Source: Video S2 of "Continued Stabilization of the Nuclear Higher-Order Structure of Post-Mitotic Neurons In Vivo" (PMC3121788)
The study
The authors isolate nuclei from the cerebral cortex of male Wistar rats of four ages (0, 7, 80 and 540 days after birth) and compare how DNA is attached to the nuclear matrix (NM), with rat hepatocytes for comparison. Nuclei are lysed with detergent and high salt to give nucleoids: histone-free, supercoiled DNA loops still anchored to the NM.

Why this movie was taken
It is the 7-day neuron sample in a DNA halo assay run on each age. One isolated nucleoid, not a living cell, is exposed to 80 µg/ml ethidium bromide. The dye makes DNA fluoresce (orange-red here) and, by intercalating, can unwind the loops and pull on the NM; DNA that spreads beyond the core is measured as a halo. Single panel, epifluorescence, 30 frames over about 30 s; no clock or scale bar in the frames. The exact moment of dye addition relative to the first frame is not given.

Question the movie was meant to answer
How do the nucleoid's core and DNA respond to a high concentration of ethidium bromide over 30 s, and does its shape or outline change?

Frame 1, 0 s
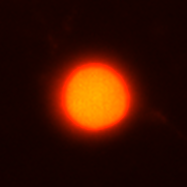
The nucleoid is what remains of a 7-day cortical neuron's nucleus after detergent and high salt have removed membranes, histones and most soluble protein. Its DNA persists as long loops anchored at their bases to the nuclear matrix, a protein scaffold including the lamina, and stays negatively supercoiled because the anchors stop the loop ends from rotating. Ethidium slides between base pairs and unwinds the helix. In other nucleoids, rising doses first relax and expand such loops, then wind them the opposite way and condense them, whereas damaged loops fail to condense (PMC1977490). In rat hepatocyte nucleoids the unwinding, expanding loops also pull on the matrix, which can fracture or hold depending on age (PMC2806039). The experiment therefore tests both loop topology and whether the matrix and its anchors withstand the strain.

Here the DNA has already bound dye, since it fluoresces strongly, so this is not an untreated state. Most of the signal lies in one compact, nearly round core with no visible rupture, so the matrix probably still confines most of the DNA. The core is not quite circular: a blunt corner sits beside a slightly flattened stretch of edge. Next to that corner the surrounding skirt tapers into a thin, straight strand, probably a DNA fibre drawn out of this nucleoid, though a loose strand lying against it would look similar. The rest of the skirt could be a short halo of loops or out-of-focus glow; a single frame cannot separate them.

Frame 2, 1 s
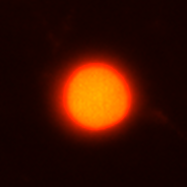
The nucleoid holds its shape over this second: its core diameter is the same to within about half a per cent, and its DNA neither spreads outward nor draws inward. The core shifts sideways by about two per cent of its diameter and the nearby stray material moves with it, so this is drift of the fluid or stage, not loops pulling the matrix out of shape. The fine mottling does not move with the core. It stays fixed to the camera, so it says nothing about whether the DNA is held in place.

Fluorescence falls by about one per cent, and the surrounding dye glow falls a little too. A loss shared by nucleoid and medium fits bleaching or a lamp change better than DNA leaving, and there is no net rise to suggest a new wave of dye binding. A steady outline fits either a matrix that resists the torsional strain or loops whose winding has barely changed in this interval, and these frames cannot separate the two. The skirt has not widened, so there is no sign yet of a growing halo.

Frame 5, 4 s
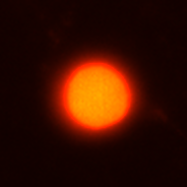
The nucleoid is still holding its form: over these three seconds the core keeps its outline and changes in diameter by well under one per cent, and its DNA stays inside without a burst or a collapse. The flattened stretch of edge and the blunt corner beside it both persist at the same place. A free liquid drop would tend to round up, so this fits DNA held by a solid scaffold, probably the matrix with its anchors, although three seconds is a short test.

The skirt has not clearly gained on the core, so loops are not yet visibly spreading outward. Core fluorescence slips by another one to two per cent, so there is no net sign of a large new wave of dye binding. Any unwinding or rewinding still under way is therefore either too small to move the boundary or is being absorbed by loops within the core.

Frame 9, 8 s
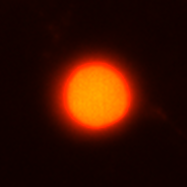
The nucleoid keeps its DNA confined for another four seconds: the core's diameter stays within about one per cent, the flattened stretch and blunt corner persist, and DNA is neither thrown out nor visibly compacted.

The one candidate change is in the skirt, which becomes about four per cent brighter relative to the core while its outer contour holds or edges outward by less than one per cent. The core itself loses about one per cent of its signal. A few peripheral loops may be easing outward, the first step of a small halo, but the gain is slight and uneven bleaching of core and skirt could account for part of it. The brightest zone shows no distinct local retreat, only the slight dimming shared around the core.

Faint stray strands beyond the shoulder opposite the flattened stretch drift gradually away while the core stays almost still. Gentle flow is therefore likely, and it does not visibly strip DNA from the matrix or deform it. This is consistent with firm anchorage but does not reveal the loops' winding state.

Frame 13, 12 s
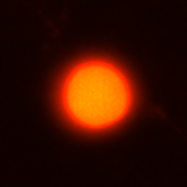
The nucleoid remains mechanically stable: over these four seconds its core keeps the same diameter and flattened stretch of edge, with no burst or packing down. The skirt again gains slightly on the core, by about three per cent, and its outer contour edges out by a fraction of a per cent while the core dims by just over one per cent. This keeps a slow, very small outward shift of loops possible. The core's brightness range is not clipped on its dimmer channel, so a clear net rise in dye signal would have shown; there is none, although bleaching could offset slow binding.

The stray strands now behave differently from one another. The group beyond the opposite shoulder moves away by about a tenth of the core's diameter, whereas the strand beside the flattened side barely moves and stays joined to the skirt by a tapering bridge. That fits a DNA fibre tethered to the nucleoid, though a strand stuck to the glass beside it is not excluded. If intact loops are rewinding under heavy dye, the matrix is taking that strain without visible deformation.

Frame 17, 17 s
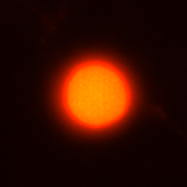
The nucleoid does not visibly change its form over these five seconds: its core keeps the same diameter to within about half a per cent, and its flattened edge and neighbouring corner stay at the same angle, so the core has not detectably rotated. The small bright patch inside the core cannot support that reading, because it belongs to the pattern fixed to the camera.

Beneath the stable outline, the core dims by a further one to two per cent while the skirt gains on it by about three per cent. Bleaching explains the dimming, but alone would not be expected to brighten the skirt, so a few loops may have eased outward. Any such halo is tiny: the outer contour moves by less than one per cent. Rewound, compact loops would explain why so little spreads, but so would loops that settled before the recording or a matrix that confines relaxed DNA.

The stray strands beyond the opposite shoulder drift farther away, more slowly than before, while the strand joined to the skirt shifts only slightly, again without deforming the core.

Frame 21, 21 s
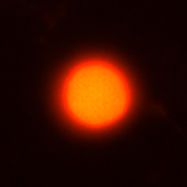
The nucleoid remains mechanically steady for another four seconds: its core keeps its flattened edge and, within half a per cent, its diameter, and the DNA forms no clearly wider halo and does not pack down. Fluorescence continues its slow decline, by about one and a half per cent. The skirt now gains only about one per cent on the core, so any outward easing of loops has nearly stopped. If ethidium is still changing the winding of intact loops, the matrix and its anchors probably absorb that stress without giving way. Stability alone does not show whether the loops are rewound or relaxed but confined.

The stray strands beyond the shoulder opposite the flattened edge have moved only slightly farther off. The strand on the other side keeps the same straight course and its tapering bridge to the skirt. It may be DNA drawn from the nucleoid, but nothing shows it being pulled out during the recording. By 21 s a very faint smudge, probably a loose fragment, has appeared beyond the flattened side.

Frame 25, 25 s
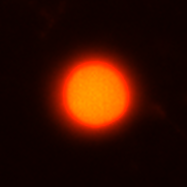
The nucleoid still holds its DNA in place: over these four seconds the core keeps its flattened edge and corner at the same angle, so it has not turned detectably, and there is no clear spreading, packing down or local bulge.

The core dims by about one per cent, and its brightest zone retreats slightly all round. The outer boundary barely follows, so bleaching is likelier than loops compacting; the edge has not become softer, which argues against a focus change. The skirt holds its share of the signal, so whatever small outward easing of loops occurred earlier has levelled off. There is no net new rise in dye signal, so any large change in loop winding probably came before the recording.

The strand joined to the skirt stays put and straight. The group beyond the opposite shoulder creeps slightly farther away, and the loose smudge drifts by about a third of the core's diameter. Neither deforms the core or visibly draws DNA from it.

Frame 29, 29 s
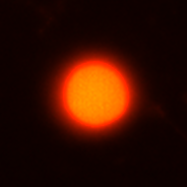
The nucleoid ends the recording much as it began: over these last four seconds its core keeps its flattened edge, with its diameter within half a per cent, and its DNA neither spreads into a wider halo nor packs down. The core dims by a further one per cent or so, continuing the slow fall that has run since the first second. The dye glow in the medium fades as well, so this is more likely bleaching or a lamp change than loops compacting or leaving.

The faint smudge drifts past the core by about a quarter of the core's diameter, while the core stays put. The strand remains a thin, fairly straight thread joined to the skirt, with no bending or pulling out.

Across about 30 s, the matrix probably confines most of the DNA. Without the dye-free state, this movie cannot tell rewound loops from relaxed, confined ones, or show how tightly they are anchored relative to other ages.

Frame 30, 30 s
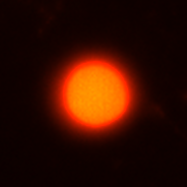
The nucleoid does not visibly change in this last second: its core keeps the same diameter and flattened edge, its DNA neither spreads beyond the existing skirt nor packs down, and fluorescence changes by well under one per cent. No late wave of dye binding shows. The strand keeps its place, its straight course and its tapering bridge to the skirt, and the loose smudge shifts only slightly.

A stable outline shows that the DNA stays confined, but not that the matrix is bearing torsional strain. Nicked loops could swivel and release that strain, and intact loops may have finished rewinding before the first frame. The answer for this nucleoid is therefore no marked change in shape or outline over about 30 s, with at most a very small outward easing of loops into the skirt and the winding state of those loops unresolved.

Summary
A nucleoid is histone-free DNA held as supercoiled loops by the nuclear matrix. Intercalating ethidium first relaxes intact loops, then at high dose rewinds them the opposite way, so they can spread and condense again; damaged loops do not condense (PMC1977490). At 0 s this 7-day neuron nucleoid is already brightly stained, its DNA concentrated in a compact core. Through 4, 17, 25 and 30 s most DNA stays there: no burst, collapse or clearly widening halo. A flattened edge and the blunt corner beside it keep their place, so the core does not detectably rotate.

Three slow changes run beneath this stability. The core's recorded signal falls by about a tenth, steadily from the first second, and the dye glow around it falls by about a third, so bleaching or a lamp change is likelier than loss of DNA. The bright core's half-height diameter shrinks by about 2% and the outer outline by about 1%. The skirt gains roughly an eighth relative to the core, mostly between 4 and 17 s and on all sides, with its contour moving less than 1% outward. A few loops may have eased outward, but uneven bleaching is not excluded. The internal mottling stays fixed to the camera, so it is no evidence about anchorage. The matrix probably confines the DNA, but strain on it was not measured.

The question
The movie answers partly. Under 80 µg/ml ethidium bromide, this nucleoid essentially keeps its shape for 30 s, with no rupture, buckling or obvious halo growth. The outer outline becomes only about 2% rounder, while the bright core's proportions hold.

Other clips in the series show that spreading can be recorded at this dose. A newborn hepatocyte nucleoid swells by nearly 40% in about a dozen frames as its core pales; an 80-day hepatocyte spreads a broad halo around a lasting core; and a newborn neuron's skirt gains about half relative to its core. The authors describe the other neuron clips as a small, homogeneous halo around a very stable matrix, and this skirt is compatible with that reading. High dose alone therefore does not keep every nucleoid compact, and this one resists spreading more than the hepatocytes shown.

The movie does not show how its loops are wound. Dye had bound before the first frame, so early spreading or recoiling could have been missed. Rewound loops, relaxed but confined loops, and nicked loops all fit. One nucleoid cannot show how 7-day neurons differ from other ages.

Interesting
1. The skirt tapers into a thin straight strand beside the core's blunt corner in every frame. It could be a DNA fibre drawn out and still tethered to the matrix, since the strand shifts the same way as the core while fragments opposite travel much farther. The join is clear in projection; the tether is moderately likely, because both could be stuck to the glass. Gentle flow and DNase would test this; lamin staining would show whether the corner is a pulled scaffold.

2. Core and surrounding dye glow both fade. In other DNA halos, the light used to image ethidium breaks DNA (PMC5526987), so some loops might relax during imaging. Dimming is sure, nicking is a guess. Varying the light dose and deliberately nicking controls would separate them.

3. The skirt brightens slightly against a fading core without the core's edge softening, which argues against simple defocus. It may be a short halo that had mostly formed before filming. Confocal sections, and imaging from before dye addition through a stepwise ethidium series, would decide.

